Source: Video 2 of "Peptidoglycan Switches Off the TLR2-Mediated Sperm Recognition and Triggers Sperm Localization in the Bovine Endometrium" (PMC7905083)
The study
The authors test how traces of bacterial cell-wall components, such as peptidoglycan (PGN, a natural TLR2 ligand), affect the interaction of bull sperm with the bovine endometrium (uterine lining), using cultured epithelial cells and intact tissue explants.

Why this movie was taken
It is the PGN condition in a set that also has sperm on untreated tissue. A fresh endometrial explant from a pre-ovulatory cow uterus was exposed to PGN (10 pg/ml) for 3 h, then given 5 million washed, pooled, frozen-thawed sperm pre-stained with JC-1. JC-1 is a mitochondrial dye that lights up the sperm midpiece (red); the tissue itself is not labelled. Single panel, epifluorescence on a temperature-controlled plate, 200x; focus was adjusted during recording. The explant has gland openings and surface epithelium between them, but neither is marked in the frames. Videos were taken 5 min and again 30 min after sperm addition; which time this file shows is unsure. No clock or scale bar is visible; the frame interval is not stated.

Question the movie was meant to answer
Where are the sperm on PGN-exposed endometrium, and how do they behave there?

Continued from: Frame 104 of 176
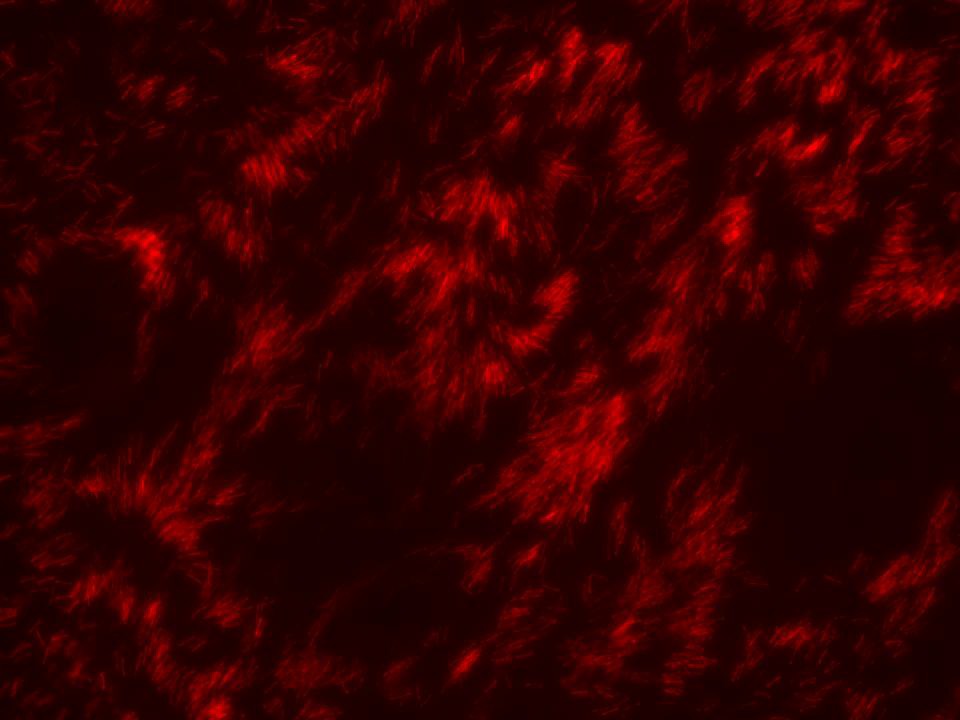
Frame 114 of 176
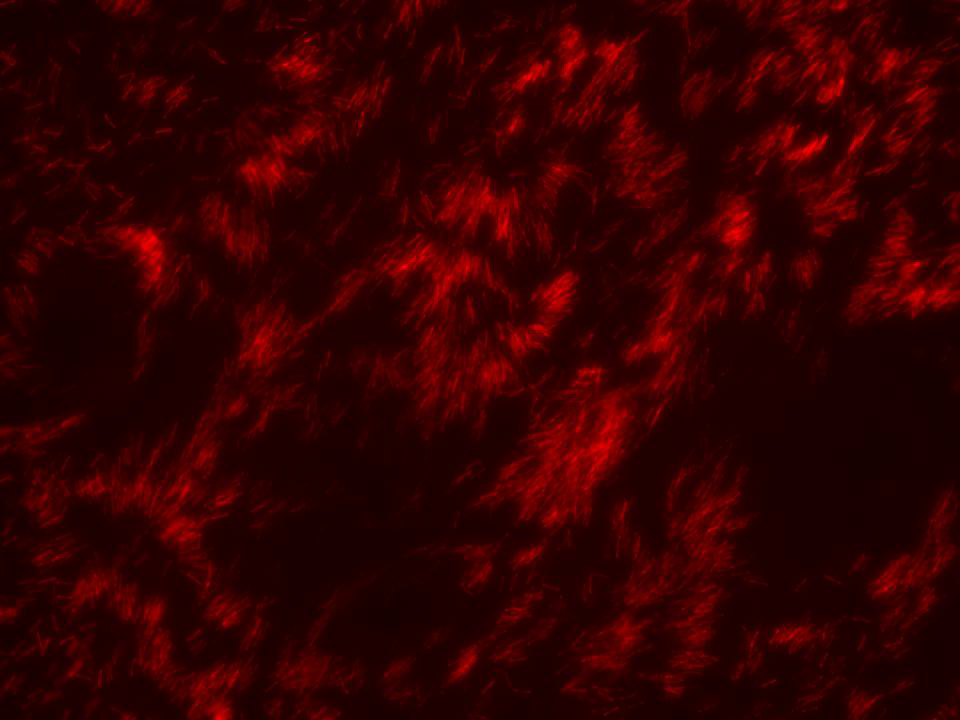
The sperm stay held at the same sites and keep beating, and this interval again changes how neighbours lean rather than where they are. In the largest bundle below the central hollow, the compact upper block loosens early. Its midpieces then spread along the bundle, so the dense signal is shared over more of its length. Unlike the earlier loosening, this one does not rebuild the stream into the neighbouring strand, and a dark slit still separates their upper parts. The crowded flagella probably spread apart within the group without leaning far enough to meet the strand.

Just below the crescent, a compact knot of midpieces opens into a short row of parallel rods, and a small tuft above the main bundle also becomes a clearer comb. Knots and combs are thus probably two phases of the same beating, although slight focus changes could help resolve single rods. The crescent keeps its curve, with its lower end looser. The large dark areas still gain no visible sperm.

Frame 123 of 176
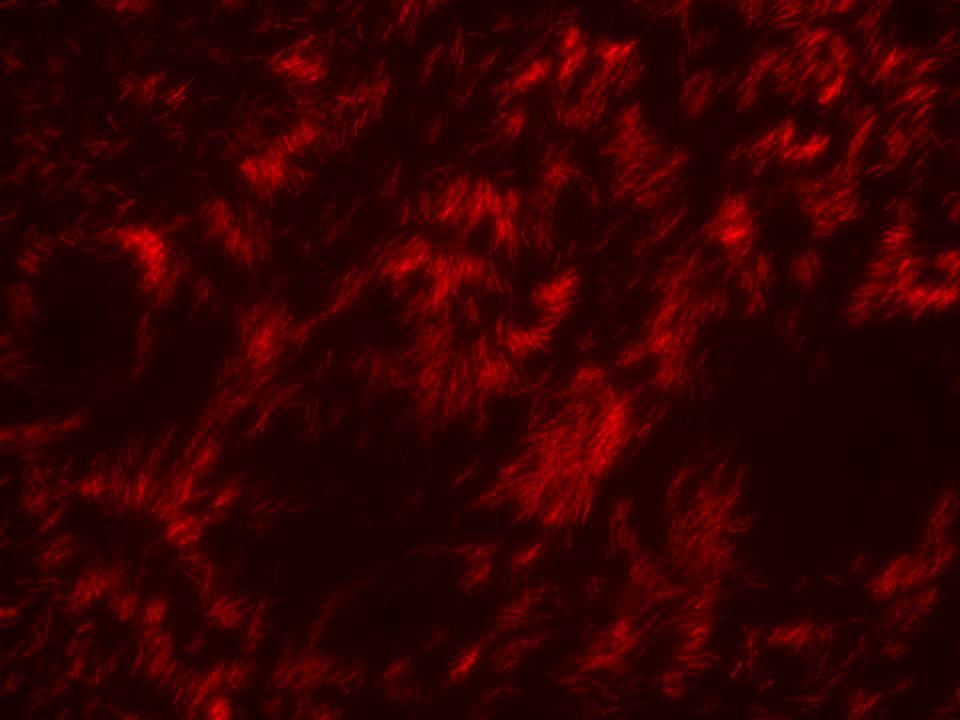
The sperm keep beating at their held sites, and this interval brings only modest changes in how neighbours lean. In the largest bundle below the central hollow, the dense signal spread along its length shifts toward the border facing the strand, while the small comb above it loses its separate rods and blends into the bundle's upper end. The strand's short, dense side tuft stays distinct for most of the interval, then loosens into more diffuse midpieces. The bundle does not rebuild the stream, so gathering at its border does not by itself join the two groups; flagella probably have to lean across the slit from one or both sides.

The crescent keeps its curve, with a compact upper tuft and a comb at its lower end. Late on, midpieces in a group bordering the large dark area part around a dark notch, much as the compact group did earlier. Leaning flagella probably open it too, though lost cells or a slight focus change could look similar. The dark areas still gain no visible sperm.

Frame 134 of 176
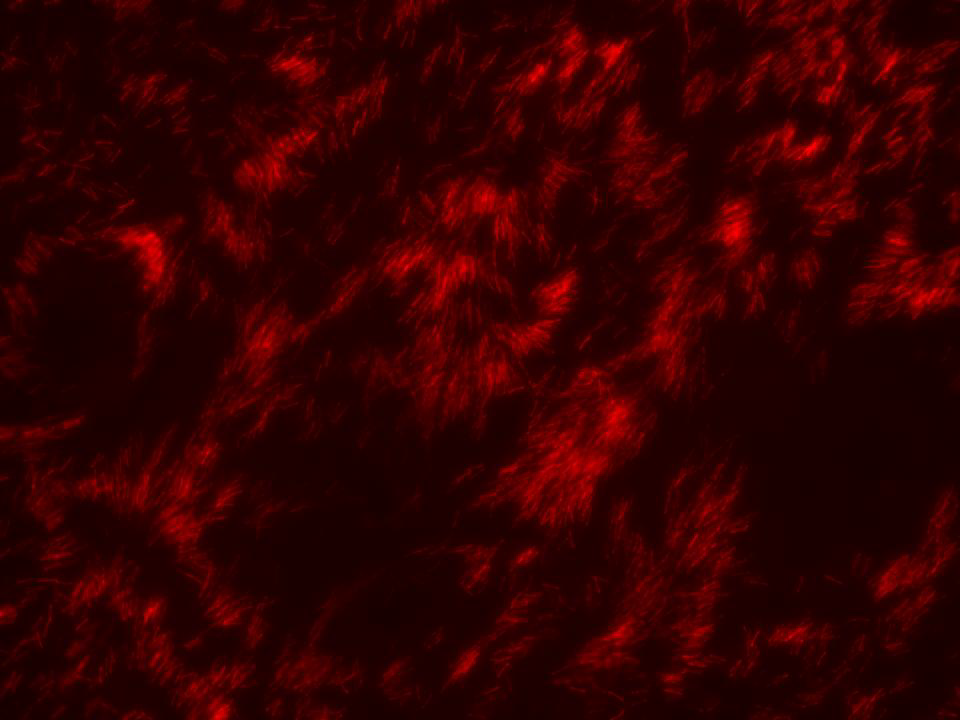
The sperm are still held and beating, and the dark notch in the group bordering the large dark area now fills in. Midpieces that had parted around it swing back across the space by the end, while the group keeps its place. This favours leaning flagella over lost cells, as in the compact group earlier, although replacement remains possible.

In the largest bundle below the central hollow, the dense signal drawn out along the border facing the strand shortens into a compact upper patch, and the border frays as midpieces there splay. A thin spur of midpieces reaches from the strand toward the bundle's upper end, but the stream does not re-form. The crescent keeps its curve, its upper tuft and lower comb changing little beyond beating. With notches, combs and borders repeatedly reversing at fixed sites, the flagella probably remain active around held heads. The large dark areas still gain no visible sperm.

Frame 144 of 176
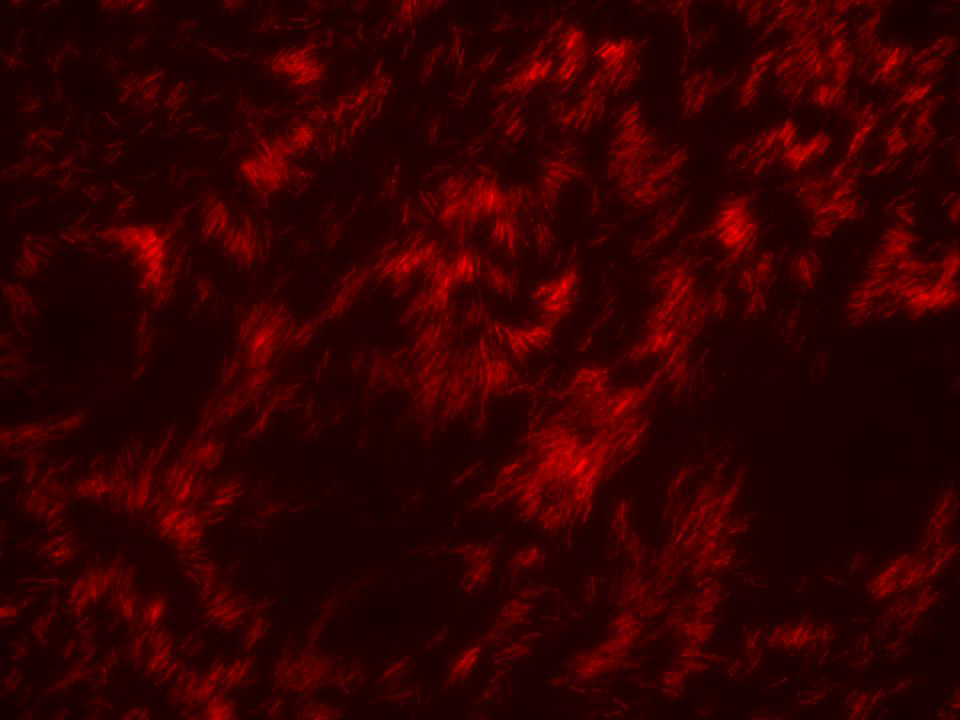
The largest sperm bundle, below the central hollow, again leans toward the neighbouring strand, while its core stays at its site. The compact upper patch holds at first, then loosens around mid-interval. The dense signal ends lower in the bundle, beside a small dark gap, while its thinner upper midpieces draw out toward the strand's lower end and nearly meet it. The strand's spur persists through mid-interval, then shortens into the strand's dense side tuft. Contact is thus partly rebuilt from the bundle's side, which supports the idea that flagella must lean across the slit to join the groups. Held heads with swinging flagella still explain this best, although some local sliding of cells is possible.

The crescent keeps its curve, and its lower midpieces stand apart more clearly as a comb. Elsewhere the groups beat in place. The JC-1 signal continues its slow, smooth decline, now about 8% below the start across the field, which by its steadiness looks more like bleaching than failing mitochondria. The large dark areas gain no visible sperm.

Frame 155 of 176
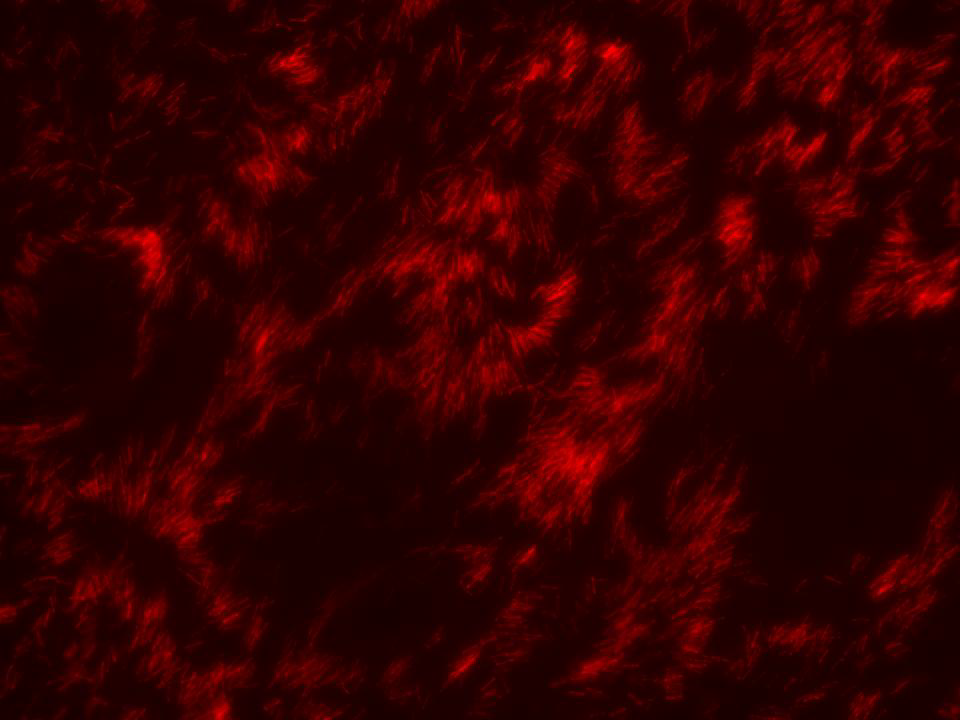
The sperm remain held and beating, and the largest bundle, below the central hollow, now meets the neighbouring strand again. From about mid-interval, its upper midpieces lean further across the slit and form a narrow bridge to the strand's lower end, leaving a dark notch above it. The bundle's core keeps its place, and the small dark gap beside it fills, so the contact comes mainly from its upper flagella swinging over. The strand's dense side tuft also loosens into more diffuse midpieces, so the strand may contribute. Some sliding of cells along the bridge cannot be excluded.

The crescent's upper tuft spreads and joins the lower comb, giving one almost continuous row of evenly spaced midpieces on the same curve. This return to a full comb late in the movie again fits a stable row of held heads, probably along a curved epithelial edge, with neighbouring flagella alternately crowding and spacing out. The large dark areas still gain no visible sperm.

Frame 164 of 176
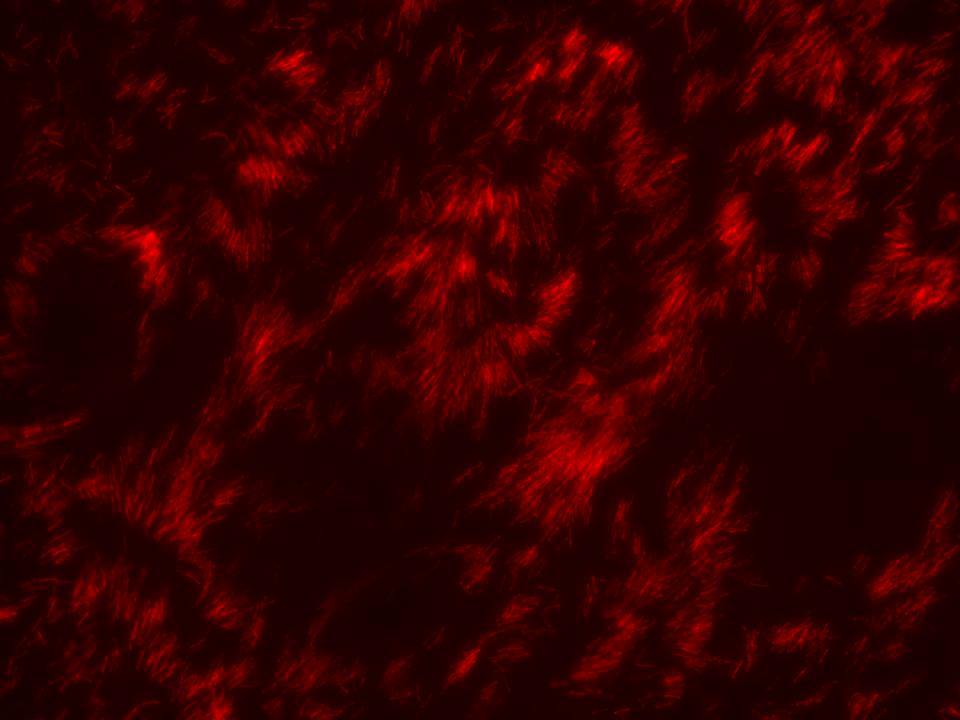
The sperm stay held at their sites and keep beating, while the bridge between the largest bundle, below the central hollow, and the neighbouring strand first strengthens and then narrows. Contact is strongest around frames 158-160. By the end the bundle's upper midpieces gather toward its core along a clearer border facing the strand, leaving a thinner link that still joins the two. This partial withdrawal is expected if crowded flagella lean across the slit and swing back around held heads; some local sliding of cells remains possible.

The crescent's even comb crowds into a compact upper tuft and a looser lower row on the same curve. Toward the sparse side, midpieces of one group separate into two bands, with a comb above a denser patch, suggesting that neighbours there also divide between local shared angles. The large dark areas still gain no visible sperm.

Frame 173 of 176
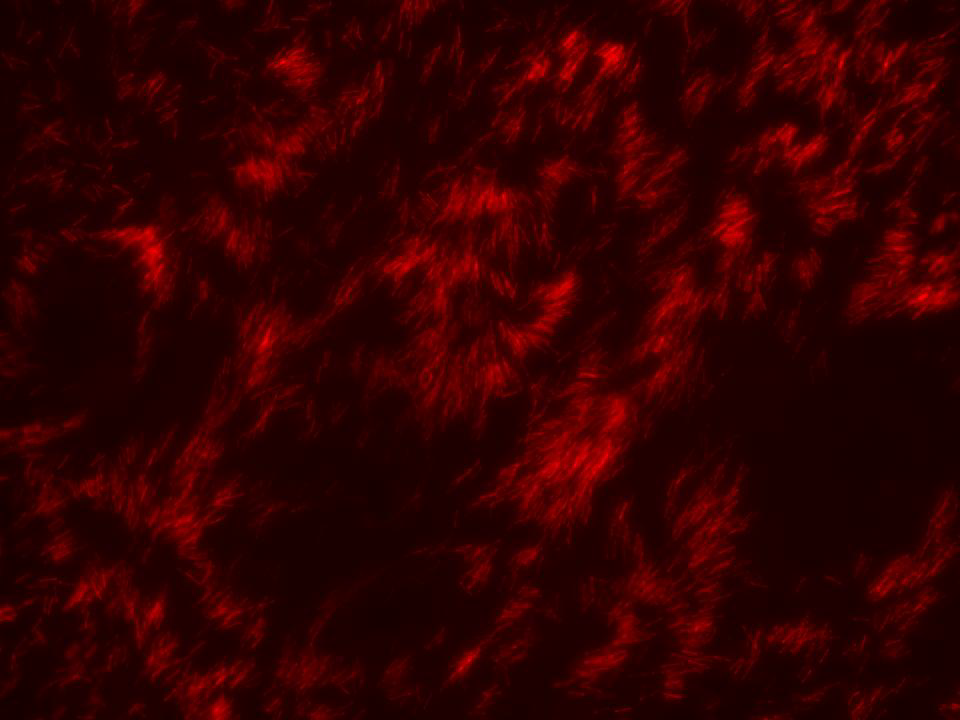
The sperm are still held and beating as the movie nears its end, and the largest bundle, below the central hollow, gathers once more along its border with the neighbouring strand. Its dense signal, low in the bundle at first, spreads upward as the midpieces swing to a shared angle, ending in a straighter edge; the link to the strand thins further but does not break. The small knot above it opens into a comb of parallel rods, and the crescent's tuft and lower row become one nearly continuous comb on the same curve. Both fit flagella spacing out around held heads.

Within the fan, what looks like a small closed loop re-forms by about frame 168, where a similar ring had been visible around frames 150-157. Between these appearances, and still at the start of this interval, the same spot shows separate parallel rods. Neighbouring midpieces whose ends lean together therefore explain it better than one sperm with a coiled midpiece, which should not uncoil and recoil so readily.

Retention with sustained beating has thus lasted throughout, and the large dark areas gained no visible sperm. Without the untreated tissue, PGN's contribution cannot be judged.

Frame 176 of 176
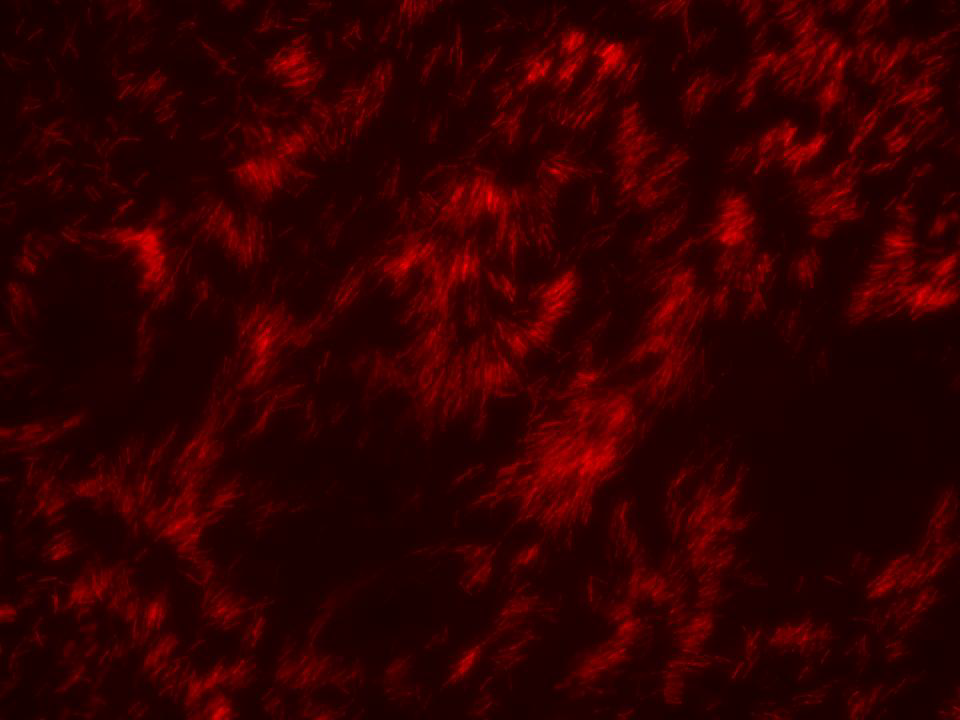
The sperm are still held and beating as the movie ends, and over these last few frames neighbours only change how they lean. In the largest bundle, below the central hollow, midpieces splay from a dense core low on the side facing the strand, so the recently straightened edge softens again. The comb just above it closes into a small knot, the reverse of its last change, which supports knots and combs being two phases of the same beating. On the hollow's far side from the bundle, midpieces spread into clearer radiating rods, while the crescent keeps its curve.

The small ring in the fan remains at its site but changes shape by the last frame, as neighbouring midpieces leaning together would; it is not good evidence for a coiled sperm.

The movie thus shows sperm retained in dense, active groups on PGN-exposed endometrium. It cannot show whether they occupy glands, or whether PGN or TLR2 signalling causes this retention.

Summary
Bull sperm gathered on PGN-exposed endometrium stay in place while their midpieces keep swinging, most likely by ATP-driven flagellar beating. No single rhythm stands out: the visible leaning unfolds over several frames, so individual beat cycles are not resolved. JC-1 marks each midpiece; its signal falls smoothly by about 8% across the field. The companion movies fade by a similar amount, so bleaching or lamp decline is likelier than lost mitochondrial potential. Dense, aligned groups are present at frame 1 and keep their sites to frame 176; real time is unknown. Within them, midpieces repeatedly crowd and spread. The crescent beside the central hollow flickers between a comb and two tufts on one curve, its gap opening widest for a frame or two at 49. The largest bundle below it straightens its border near frame 39, joins the neighbouring strand most strongly near frames 46, 70 and 158, and stands furthest from it near 127. These reversals best fit flagella leaning around held heads, pushing neighbours directly and through fluid, although exchange or sliding of some cells remains possible. Single sperm rearrange more in the sparse area. The large dark areas gain no visible sperm.

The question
The movie answers this partly. Most visible sperm on this PGN-exposed explant sit in dense, patchy groups with shared orientation, retained but moving. Few travel: about 5% of tracked midpieces in the sparse area and 1% in the crowded centre are clearly displaced, against about 18% in the companion movie of PGN after CD44 blocking, where crowding is lower and tracking easier. Curved rows around the central hollow, and midpieces rimming a second rounded hollow, fit sperm lining gland mouths or folds. Glands are unmarked and heads invisible, so neither gland entry nor head binding is established. Arrival was not captured. The untreated companion movie shows a few compact clusters with little signal between them, so the wider spread here is consistent with more association after PGN. Each is one field with different focus and frame size, so counts from replicate tissues are needed, and nothing here tests TLR2.

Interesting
First, neighbouring midpieces reach shared angles, while separate groups change at different moments (frames 31–164). This could mean local mechanical or hydrodynamic coupling. I am confident of the local alignment, less so of its cause. High-speed imaging at varied sperm density and medium viscosity would test it.

Second, large areas stay without visible sperm beside crowded groups throughout. The epithelium there may lack binding sites, or the surface may lie out of focus; a faint blurred arc within one of them favours defocus there. I am sure of the pattern, unsure of its cause. Z-stacks with labelled epithelium, glands and sperm heads, plus lectin staining for surface sugars, would separate these.

Third, the bundle and the strand join and part repeatedly, with the slit open widest near frame 127 and bridged again by 158, while both keep their sites. Contact between crowded groups may therefore be made by leaning flagella without sperm moving between them. I am confident of the cycle and moderately so of the cause. Sparse labelling of single sperm, with a head marker, would show whether any cell crosses.

